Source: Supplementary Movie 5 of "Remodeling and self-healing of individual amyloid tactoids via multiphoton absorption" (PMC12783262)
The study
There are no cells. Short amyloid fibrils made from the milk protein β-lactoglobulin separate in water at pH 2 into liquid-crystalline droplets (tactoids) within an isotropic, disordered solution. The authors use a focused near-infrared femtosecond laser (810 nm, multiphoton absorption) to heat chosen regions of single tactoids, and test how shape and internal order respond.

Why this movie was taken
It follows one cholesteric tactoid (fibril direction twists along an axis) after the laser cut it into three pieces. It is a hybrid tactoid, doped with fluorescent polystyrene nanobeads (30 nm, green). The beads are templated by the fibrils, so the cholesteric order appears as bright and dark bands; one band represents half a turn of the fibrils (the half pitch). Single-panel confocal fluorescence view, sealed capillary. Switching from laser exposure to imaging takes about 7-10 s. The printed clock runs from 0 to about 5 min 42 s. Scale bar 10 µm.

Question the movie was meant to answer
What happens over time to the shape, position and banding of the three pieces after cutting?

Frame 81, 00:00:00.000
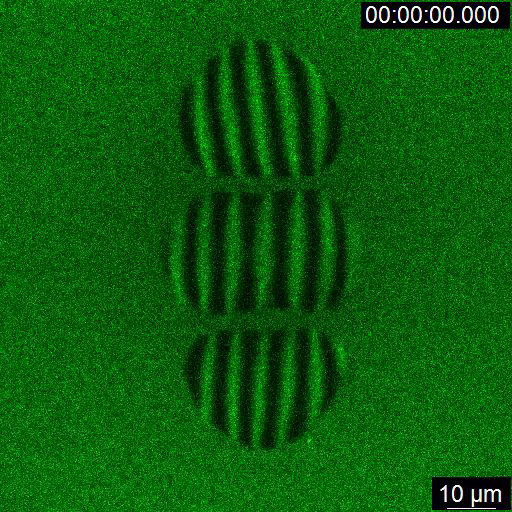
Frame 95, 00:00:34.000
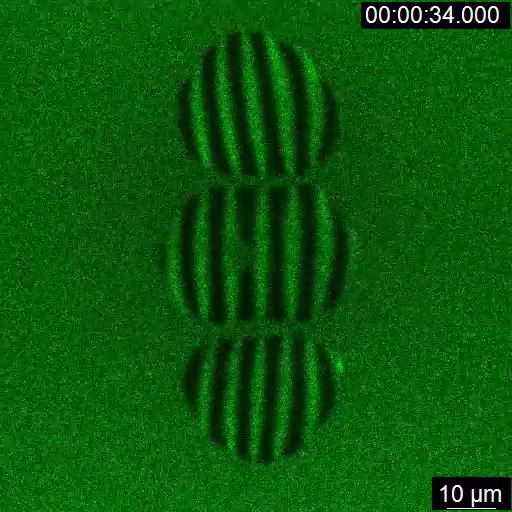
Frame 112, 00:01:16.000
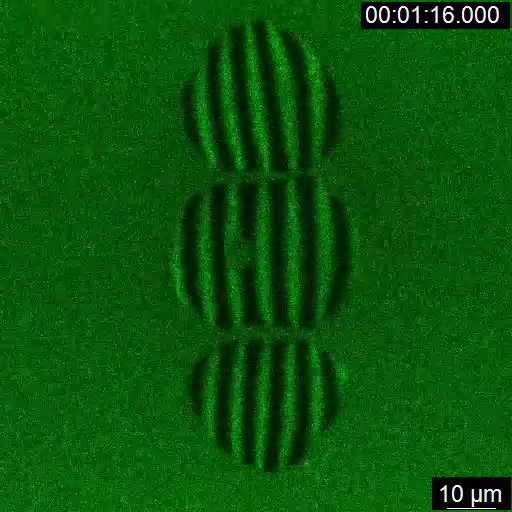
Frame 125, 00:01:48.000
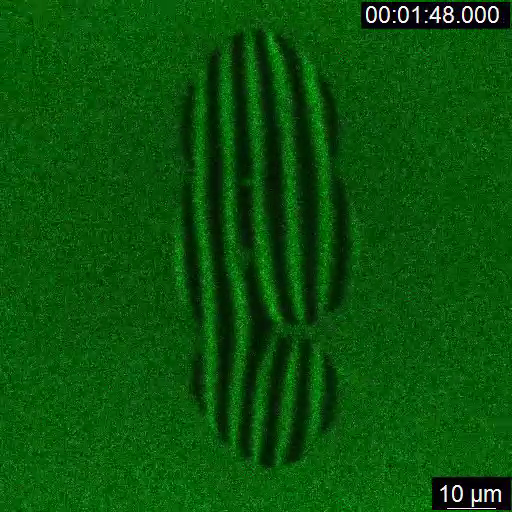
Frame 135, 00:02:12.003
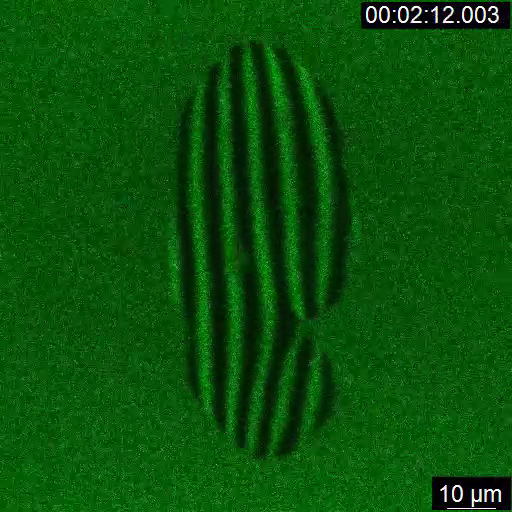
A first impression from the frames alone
The healed droplet does not return to the elongated outline of its parent. Just after the cut the chain spans about 83 µm by 36-37 µm, an aspect ratio near 2.2 including the gaps. After rejoining it keeps shortening past that outline to about 64 by 41 µm, aspect ratio near 1.6. Length times width squared is roughly compatible with conserved volume. If the pieces still marked the parent's outline at 0:00, the parent was more elongated than the shape the healed droplet is approaching. Inference: the parent was held in a long-lived elongated state, by its layered twist or earlier handling, and cutting and rejoining released it; or heating changed the balance between interfacial tension and elasticity. It is also possible that the pieces had already been pushed apart, or the parent stretched, before the first frame.

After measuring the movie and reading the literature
Cut droplet returns to roughly its original shape
The healed liquid-crystal droplet looks squatter than the freshly cut chain because cutting had stretched it: the paper's pre-cut picture of this one droplet shows it was about 1.5 times longer than wide, close to the healed shape.

The missing tests first. Movie 5 holds no pre-cut frame, no uncut neighbour and no z-stack, so the parent can be judged only from the paper's figure, and the healed droplet's true volume cannot be judged at all.

The first reader saw that a cholesteric tactoid, cut into three, rejoins and shortens past the outline of the fresh chain, and inferred that the parent had been more elongated than the healed droplet. The numbers are largely right; the inference is wrong.

The chain is about 84-85 µm long at 0 s, grows to about 93 µm at 76 s, then shortens to 65-66 µm at 342 s. Its aspect ratio falls from 2.75 to 1.59, following one exponential after merger (time constant about 75 s, plateau near 1.54), so the movie ends just before the shape settles.

The first panel of Fig. 4f shows this droplet before cutting, at the same field width: about 70.6 by 46.4 µm, aspect ratio about 1.52 (hand readings, error perhaps 2-3%). This meets the reader's own refuting condition. Supplementary Fig. 19 plots the same course: original about 70 µm, 85 at 0 s, 93 at the peak, about 67.5 at the end, and the text says the length returned to its original value. The long outline at 0 s was made by cutting.

The mechanism is inference: isotropic slabs open across the long axis, the pieces round up and push apart, and interfacial tension pulls the rejoined body back. Both other droplets cut across the bands (Movies 6 and 8) also lengthen and then shorten, while an uncut neighbour in Movie 8 keeps its area. Movie 7, cut along the bands, changes in the opposite sense. Single-exponential shape relaxation is known for flow-stretched amyloid tactoids (PMC9120485).

Results against a perfect return: the healed droplet is slightly shorter, about 11% narrower and slightly more elongated than its parent. Its section shows six dark bands against seven before. Material lost to the laser would explain this; so would a different focal plane, and there is one droplet. When the band went is unclear, because the middle piece shows a faint seventh in the first seconds. For Movie 8, Supplementary Fig. 21 and the Fig. 4h parent panel disagree about the parent's shape, so I make no general claim about residual lean.

The observation is real as numbers, misread as a comparison with the parent, and already plotted by the authors. It deserves a low score.

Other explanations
1. Parent held in a long-lived elongated state and released by cutting: its premise fails, since the parent was about 1.52; under 2%.
2. Heating changed the balance of tension and elasticity so the healed shape is rounder: against, as it is not rounder than the parent (1.59-1.61 against 1.52); about 3%. Not tested directly.
3. Pieces pushed apart before the first frame (the first reader's own fallback): agrees with the pre-cut panel and is part of the best explanation; the push itself was not filmed.
4. Spontaneous shortening, drift or zoom: against, an uncut neighbour in Movie 8 keeps its area at 3,072-3,169 µm2 (its top is cut by the frame edge) and the panel and movie fields match. No uncut neighbour is in view in Movie 5, so this control is missing for the droplet itself.
5. Focal-plane change or rotation: can explain the smaller healed section; cannot be tested without a z-stack, and does not rescue the elongated parent.

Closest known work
PMC12783262 (source; opened): same droplet and the same length curve with its pre-cut value. Nothing in the claim is left as new.
PMC9120485 (passages opened): nearest outside paper. β-lactoglobulin tactoids stretched by flow, cholesteric ones included, and fragments after breakup relax in shape as a single exponential. Same: late single-exponential shortening (here aspect-ratio tau about 75 s). Differs: stretched by flow, not by laser cutting and re-merging.
PMC7591495 (abstract only): flow deformation of amyloid tactoids with order-order transitions.
PMC7493995 (abstract only): slow cholesteric relaxation in capillaries, not free droplets.

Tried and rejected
Pre-cut frame in frames 1-80: title card only. Volume of revolution at 0-76 s: rejected, closing bridges gaps and takes in the halo. Closed-mask maximum length (89 µm): rejected, bottom rows were masked; direct extents give 92-93 µm. A residual lean along the push-apart direction as a general rule: dropped. Supp. Figs 20 and 21 show it, but the Fig. 4h parent panel conflicts with Fig. 21 and Movie 7 is still recovering when it ends. 'Six bands in all pieces from the start': weakened by the faint seventh. Movie 6 neighbour: cut by the frame edge and drifting, not a control. Supp. Fig. 18 bar and Movie 6 bar look inconsistent, so only shape was compared. Four searches found no separate report of healed shape after laser cutting.

